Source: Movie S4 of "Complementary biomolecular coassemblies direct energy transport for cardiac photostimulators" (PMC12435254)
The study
The authors make films from two peptides carrying light-absorbing units, an electron donor (quaterthiophene, in DGREFEF-4T) and an electron acceptor (perylene diimide, in KFKF-PDI), with oppositely charged sequences so that they assemble together. The films are designed to turn light into electrical cues for cells that have not been genetically modified. They grow heart muscle cells on them and test the effects of the material and of light.

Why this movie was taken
It shows neonatal rat ventricular myocytes cultured as a layer on the mixed peptide film, on a conductive polymer (PEDOT:PSS), during stimulation with a 415 nm LED pulsed at 2 Hz. Movie S3 is listed just before it as the recording before light; that both show the same field is likely but not stated. Single panel, apparently transmitted light; no fluorescent marker is mentioned. Whether the blue tint comes from the LED is not stated. Scale bar 100 µm. No clock is visible in the frames supplied, and the frame interval and time since light onset are not given.

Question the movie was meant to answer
What contractile activity, if any, does the cell layer show during pulsed light, and where and with what rhythm?

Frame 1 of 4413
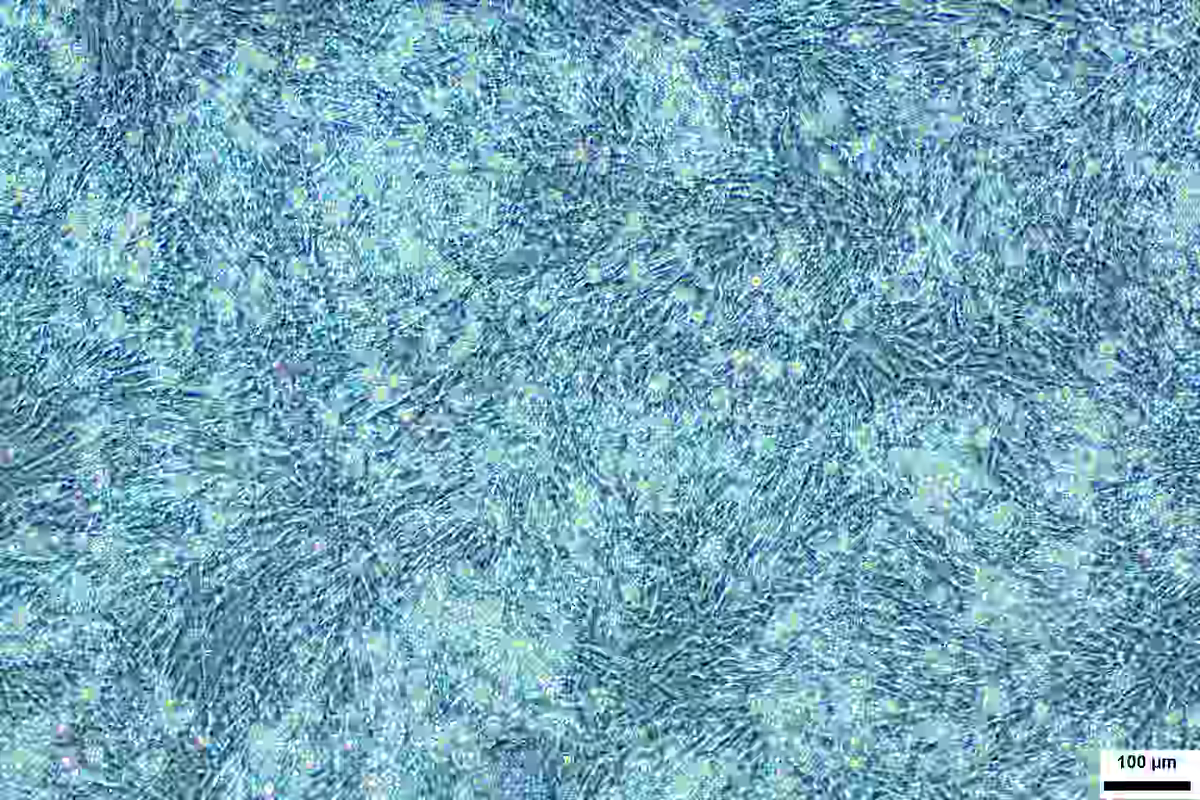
The heart muscle cells here form a confluent sheet, packed edge to edge with no clear gaps, so most have neighbours to pull on and probably to couple with electrically. Elongated cells lie side by side in bundles that fan and swirl into one another over 100 µm or so, separated by patches without clear orientation. Shortening should therefore follow a local axis that differs from patch to patch. Some spindle-shaped cells may be cardiac fibroblasts, which commonly accompany neonatal myocytes and cannot be told apart here without a marker.

In neonatal rat myocytes generally, depolarization opens L-type calcium channels, the entering calcium releases more from the sarcoplasmic reticulum, and myosin pulls on actin until calcium is pumped away. Gap junctions pass the excitation on, and many such cultures beat spontaneously. The experiment asks whether light absorbed by the donor–acceptor film, probably through charge separation at the cell–film interface, can influence that cycle without any introduced light-sensitive protein. Local heating is an alternative route.

The sheet looks intact and attached, but one still cannot distinguish rest from contraction. Beating in step with the 2 Hz pulses would suggest pacing, though spontaneous rhythm must be excluded by comparison with the recording before light.

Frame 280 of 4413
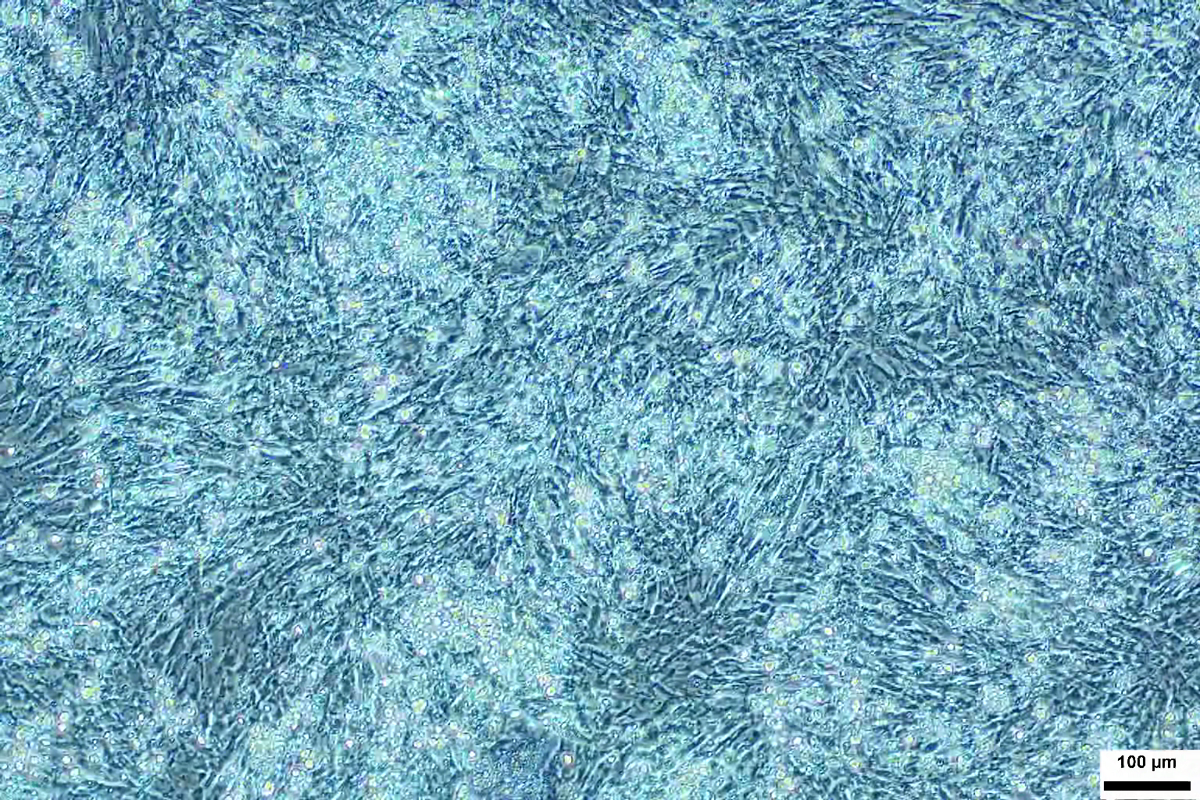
The heart muscle sheet is beating. At three separate looks between about frames 25 and 129 the whole layer is displaced, and by the next look it has returned to its resting place; no further displacement appears up to frame 280. Most of the sheet moves by only about 1 µm, but a few patches move 2–4 µm, and neighbouring patches move in different directions. That is what cells pulling along different local axes would do, and it isn't a shake of the dish. Myosin is therefore shortening cells across the field, and they relax fully each time, with no contracture or detachment.

Light pulses already reach the cells: flashes appear near frames 73, 161 and 249. The last two find the sheet relaxed, so each pulse doesn't yield a visible twitch.

The patches without orientation contain many small, rounded, refractile bodies, whereas the bundles consist of elongated cells. The round bodies are probably poorly spread or dying cells, or debris. If loosely attached, they ride passively on contraction beneath them, so their movement alone doesn't identify which cells beat.

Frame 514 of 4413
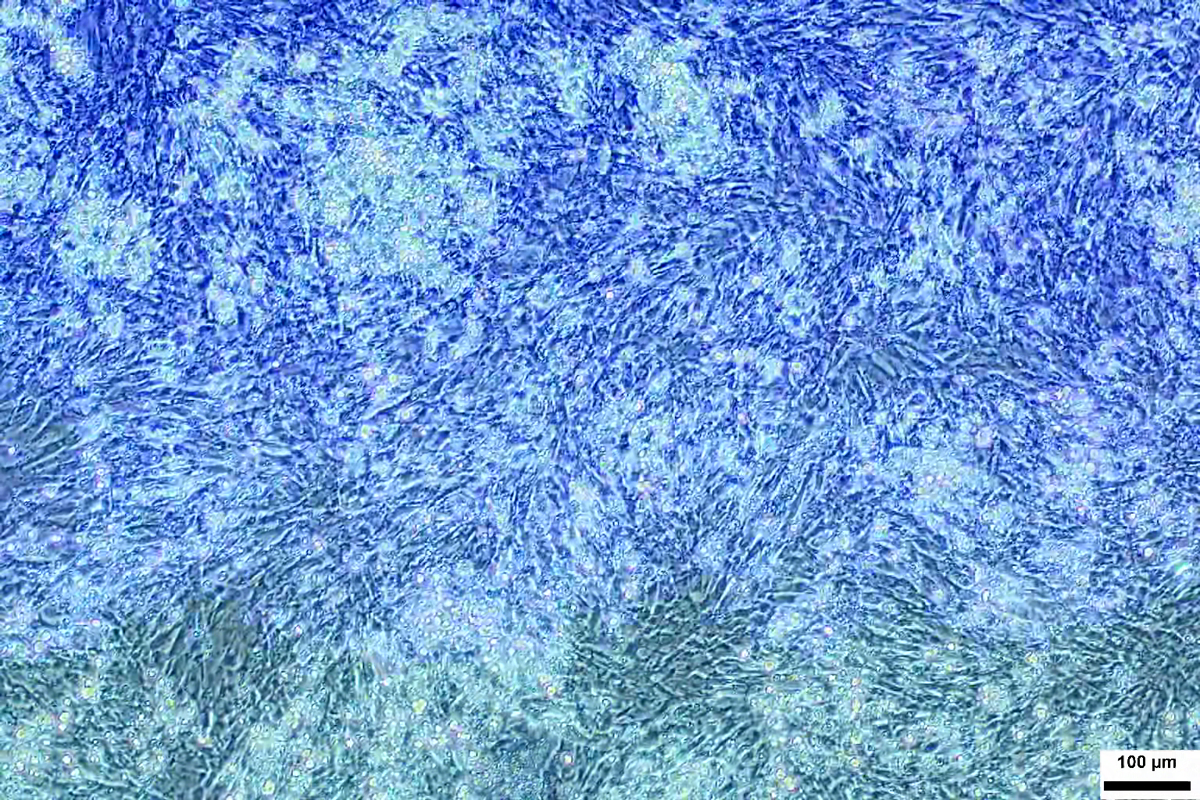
The cell layer contracts again during this interval, briefly and weakly in number: it is displaced across the field near frames 369 and 401, mostly relaxed at the looks between, and then quiet to frame 514. The same patches move most as in the first run of twitches, so the same parts of the sheet are probably pulling or yielding most.

Light pulses arrive near frames 337, 425 and 513. The last ends in a band running straight across cell bundles, as expected if the camera reads out line by line while the LED switches. It isn't a wave of excitation. The 415 nm light is probably absorbed mainly by the quaterthiophene donor, with electron transfer to the perylene diimide perhaps changing charge beneath the myocytes.

The twitches sit around one pulse spacing and skip the next, which weakens the idea that every pulse triggers a beat. In myocytes generally, peak shortening lags depolarization by roughly a hundred milliseconds or more, so a twitch need not coincide with a flash to be caused by it.

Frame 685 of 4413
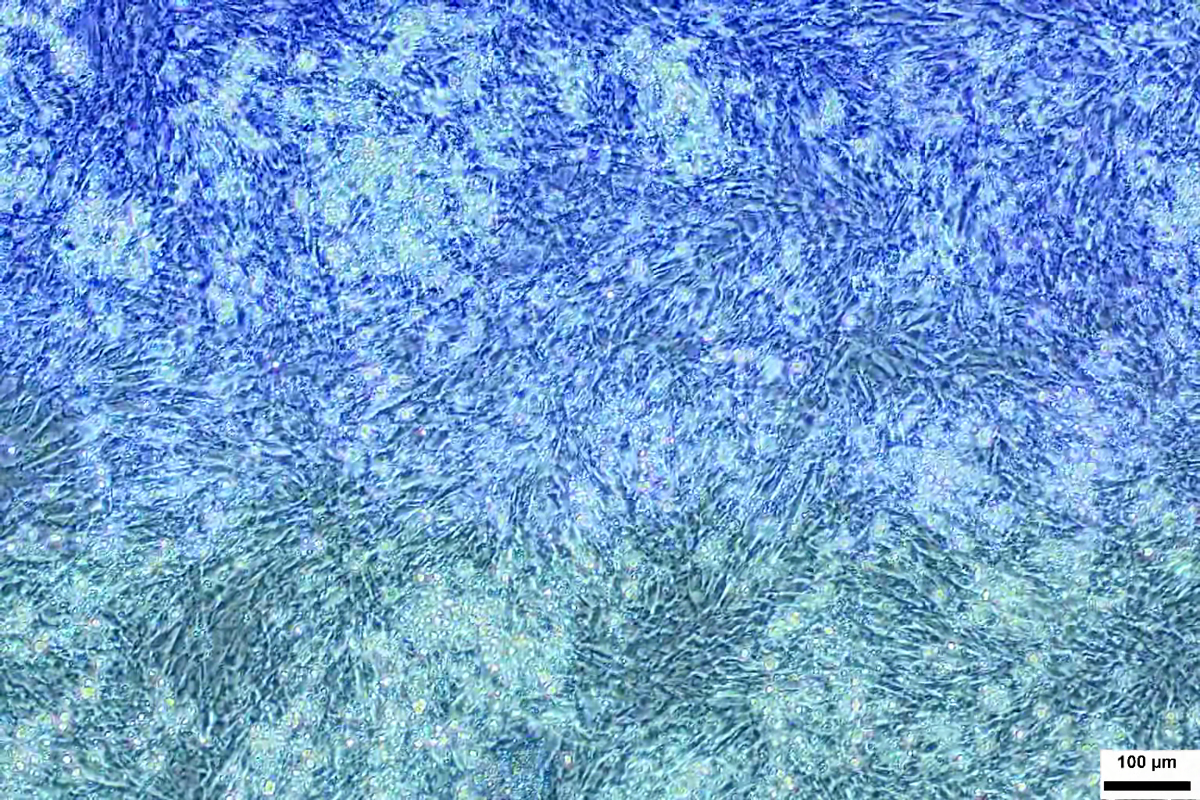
The myocytes stay relaxed for most of this interval and then begin a third run of twitches. A pulse near frame 601 finds the sheet at rest, and the next two looks still show no displacement. A small movement appears near frame 633, and by frames 665 and 673 the whole layer is displaced at two successive looks, with patches rich in round bodies moving furthest. It then relaxes before the next flash, near frame 689.

A contraction caught at two looks in a row suggests the cells stay shortened, or shorten again, over that time. Displacement across the whole field together suggests electrical coupling, because isolated cells would be expected to twitch out of step. The layer shows no lasting shortening or detachment.

The edge of the flash crosses different cells each time, so it reflects camera timing, and cells outside it probably receive the same pulse. The long relaxed stretch before the run, through at least two pulses, fits a spontaneous rhythm with pauses better than one beat per pulse, although light could still influence when a run starts.

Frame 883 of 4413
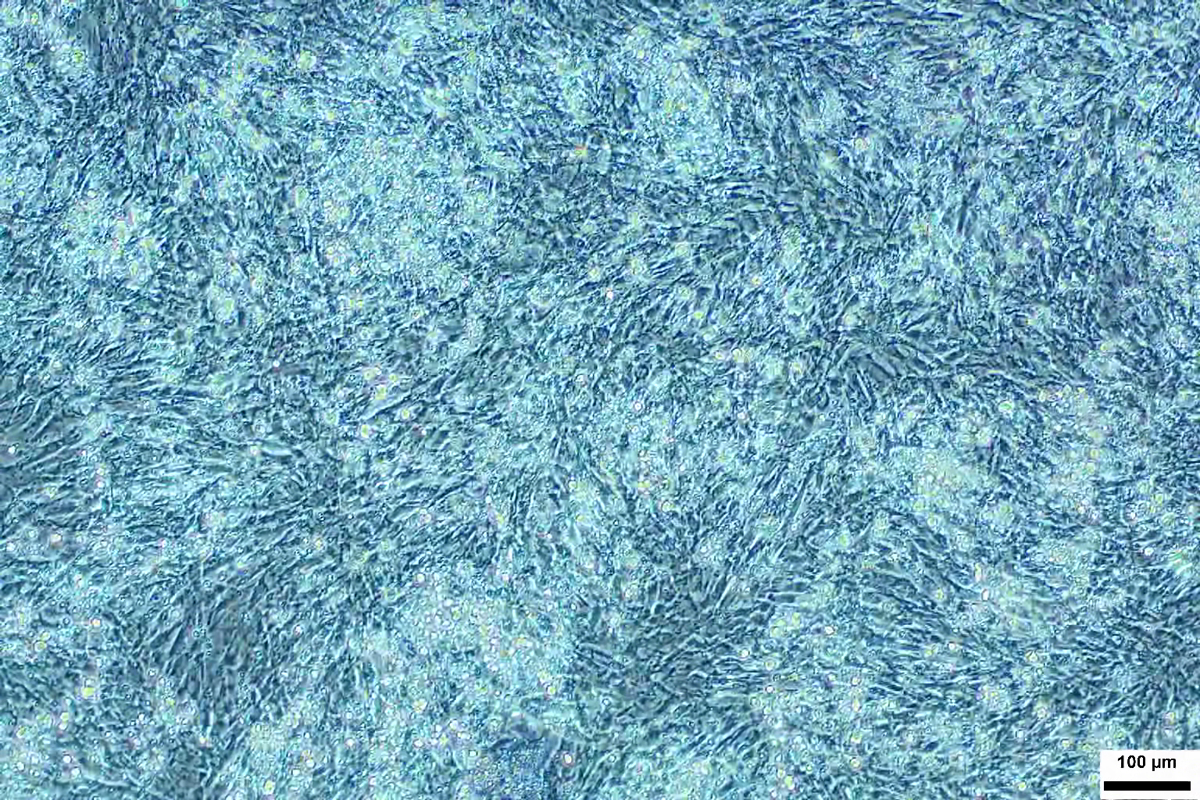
The sheet finishes a run of twitches and falls quiet. The whole layer is displaced once more near frame 705, gives a few much smaller movements up to about frame 745, and then rests for the remainder of the interval. Pulses near frames 777 and 865 both reach resting cells, and no displaced look follows either of them.

The dwindling movement at the end may be a last weak beat, or a full beat caught partly relaxed; these looks can't tell. Either way the tissue returns to its earlier arrangement, so calcium has been cleared well enough for myosin to let go.

This pause makes one contraction per pulse unlikely. In other neonatal rat monolayers, bursts of faster beats separated by occasional pauses arise without light (PMC4452796), so the pattern could be the culture's own. The stretched stiff support matters too: synchronous neighbours pull against one another, so most cells can generate tension with only about a micrometre of movement. Electrical activity without visible shortening during the pause is untested, because no voltage or calcium reporter is mentioned.

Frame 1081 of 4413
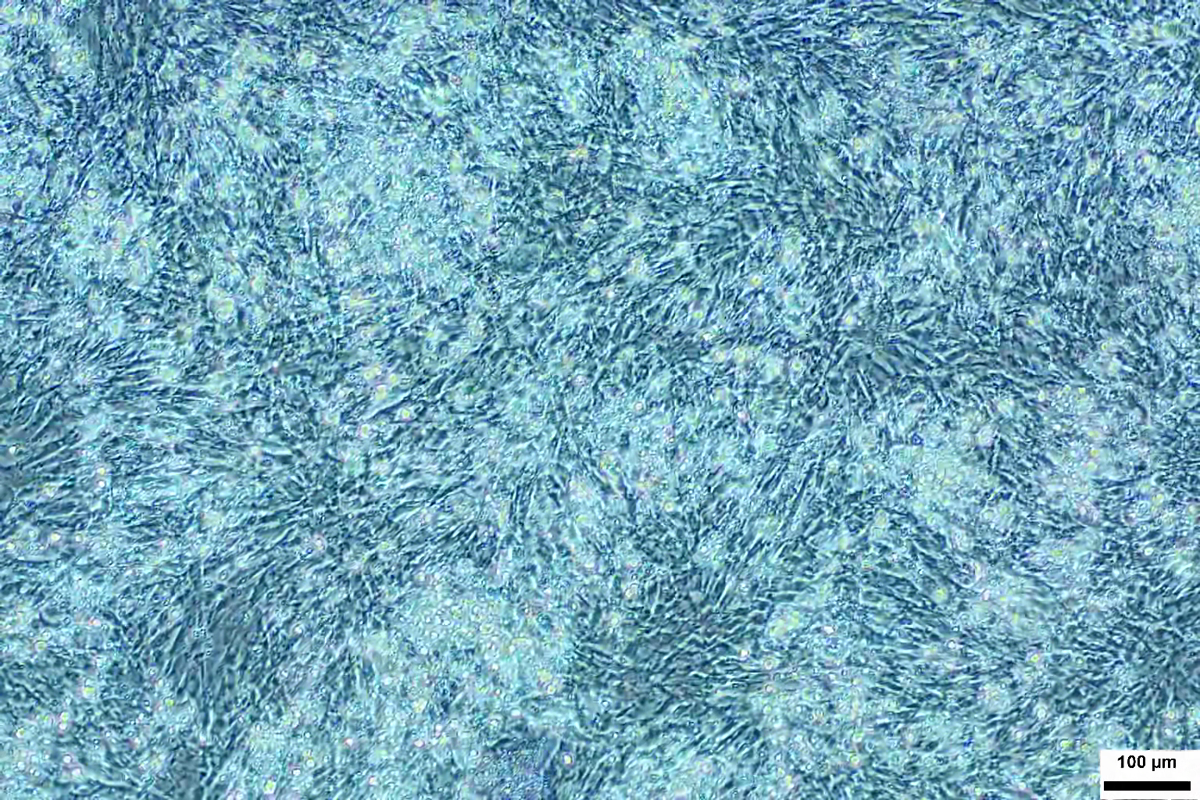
The myocyte sheet starts another run of twitches after its rest. A pulse near frame 953 finds it relaxed; the whole field is then displaced near frames 1001 and 1033, partly displaced near 1065, and relaxed at looks between them, including during the next pulse near frame 1041. Cells are therefore at rest during some flashes and contracted well away from others.

Runs have now begun near frames 369, 665 and 1001, roughly 300–340 frames apart, whereas flashes come about every 88 frames. Activity thus recurs once for three or four pulses and isn't captured one-for-one by the light. A run may represent a pacemaking group of cells repeatedly reaching threshold and exciting coupled neighbours, then falling silent while calcium stores or membrane currents recover; that mechanism is a guess.

During a flash, the patches rich in round bodies wash out while the elongated bundles stay darker. This follows the transmission differences already present without the flash plus camera saturation, so it doesn't map which cells are excited.

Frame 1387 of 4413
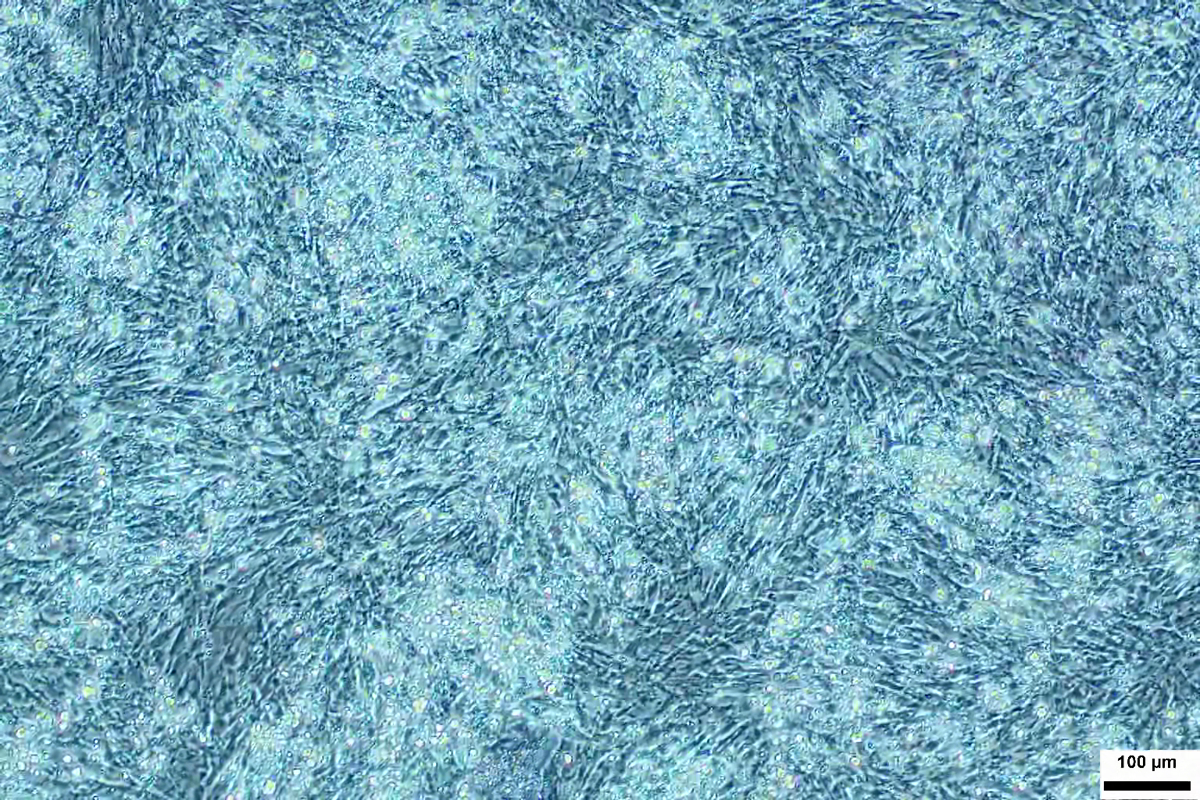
The sheet rests through most of this interval and then resumes contracting. From about frame 1089 to 1297 no look shows displacement, although two pulses arrive, near frames 1129 and 1217. A new run then begins: the whole layer is displaced near frames 1305, 1345 and 1377 and relaxed at most looks between.

The first of these twitches coincides with the leading part of a flash. That alone doesn't show triggering, because earlier runs began at other points in the pulse cycle, and muscle takes time to shorten after excitation.

The two ignored pulses are informative. If each pulse depolarized the myocytes enough to open sodium channels, a rested, coupled sheet should fire and shorten as strongly as it does moments later. It evidently can contract, so missing sarcomeres or too small a twitch don't explain the silence. More probably each pulse leaves the cells below threshold, or the sheet isn't excitable during the pause. The film could still shift timing slightly without commanding each beat.

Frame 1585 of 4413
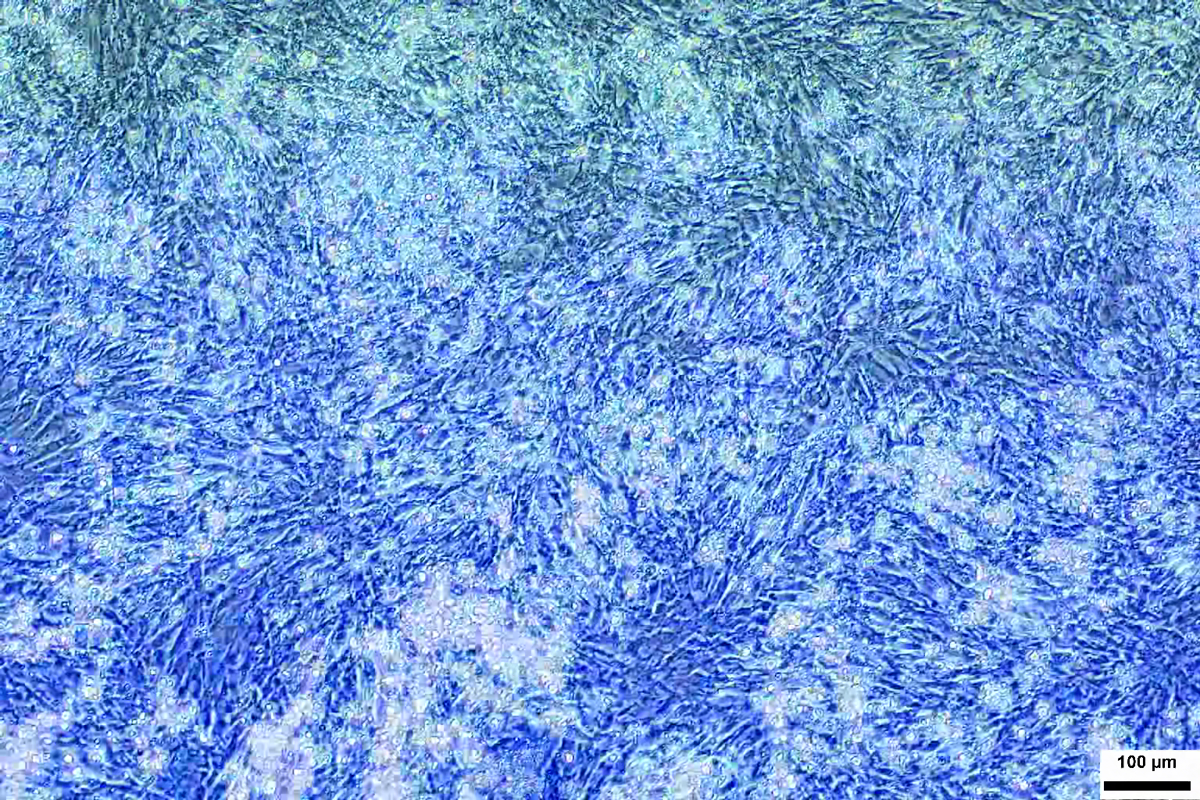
The myocyte sheet completes its run of twitches and becomes quiet. The layer is displaced near frame 1425, partly so near 1441, and then rests for the remaining looks, through pulses near frames 1489 and 1577. Each twitch had ended in full relaxation, and bundles and round bodies are back in their resting pattern.

At about this time the whole field also slides by a little under a micrometre without deforming. All regions move together, so this is drift of the sample or stage and not shortening.

Repeated pulses and contractions produce no cumulative effect. If calcium were building up from beat to beat because the cells could not pump it away, resting tension and sustained shortening would be expected, and none appears. The calcium cycle therefore seems to recover well enough for mechanical relaxation, though this movie doesn't measure calcium. The later flash fades gradually across continuous bundles without bending them, so its edge reflects exposure timing and not spreading excitation.

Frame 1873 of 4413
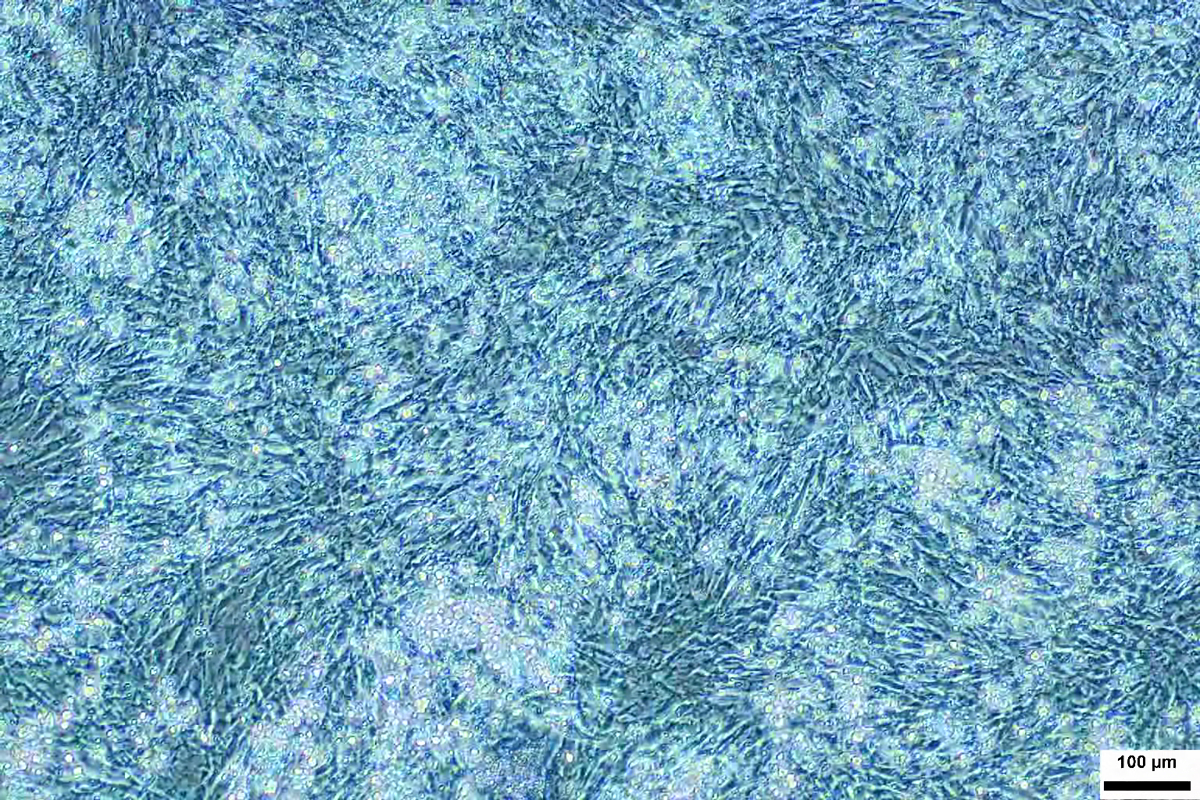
The myocyte sheet goes through a fuller run of contractions and then rests. The whole field is displaced near frames 1617, 1641, 1649, 1697 and 1753, with relaxed looks between, and no displacement is seen from about frame 1761 to the end of the interval. The same patches, mostly rich in round bodies, again move furthest, and neighbouring areas move in different directions, so the mechanical pattern repeats from run to run.

The relation to light is loose. Near frame 1753 cells are contracted while a flash is on; at the very next look the flash is still on and they have relaxed; a further flash near frame 1841 finds them fully at rest. A contraction locked to each pulse would place the cells in the same state at the same point of every flash.

The faint trace of pulse light that remains along cell edges at the latest moment is probably carried by video encoding and doesn't time a response.

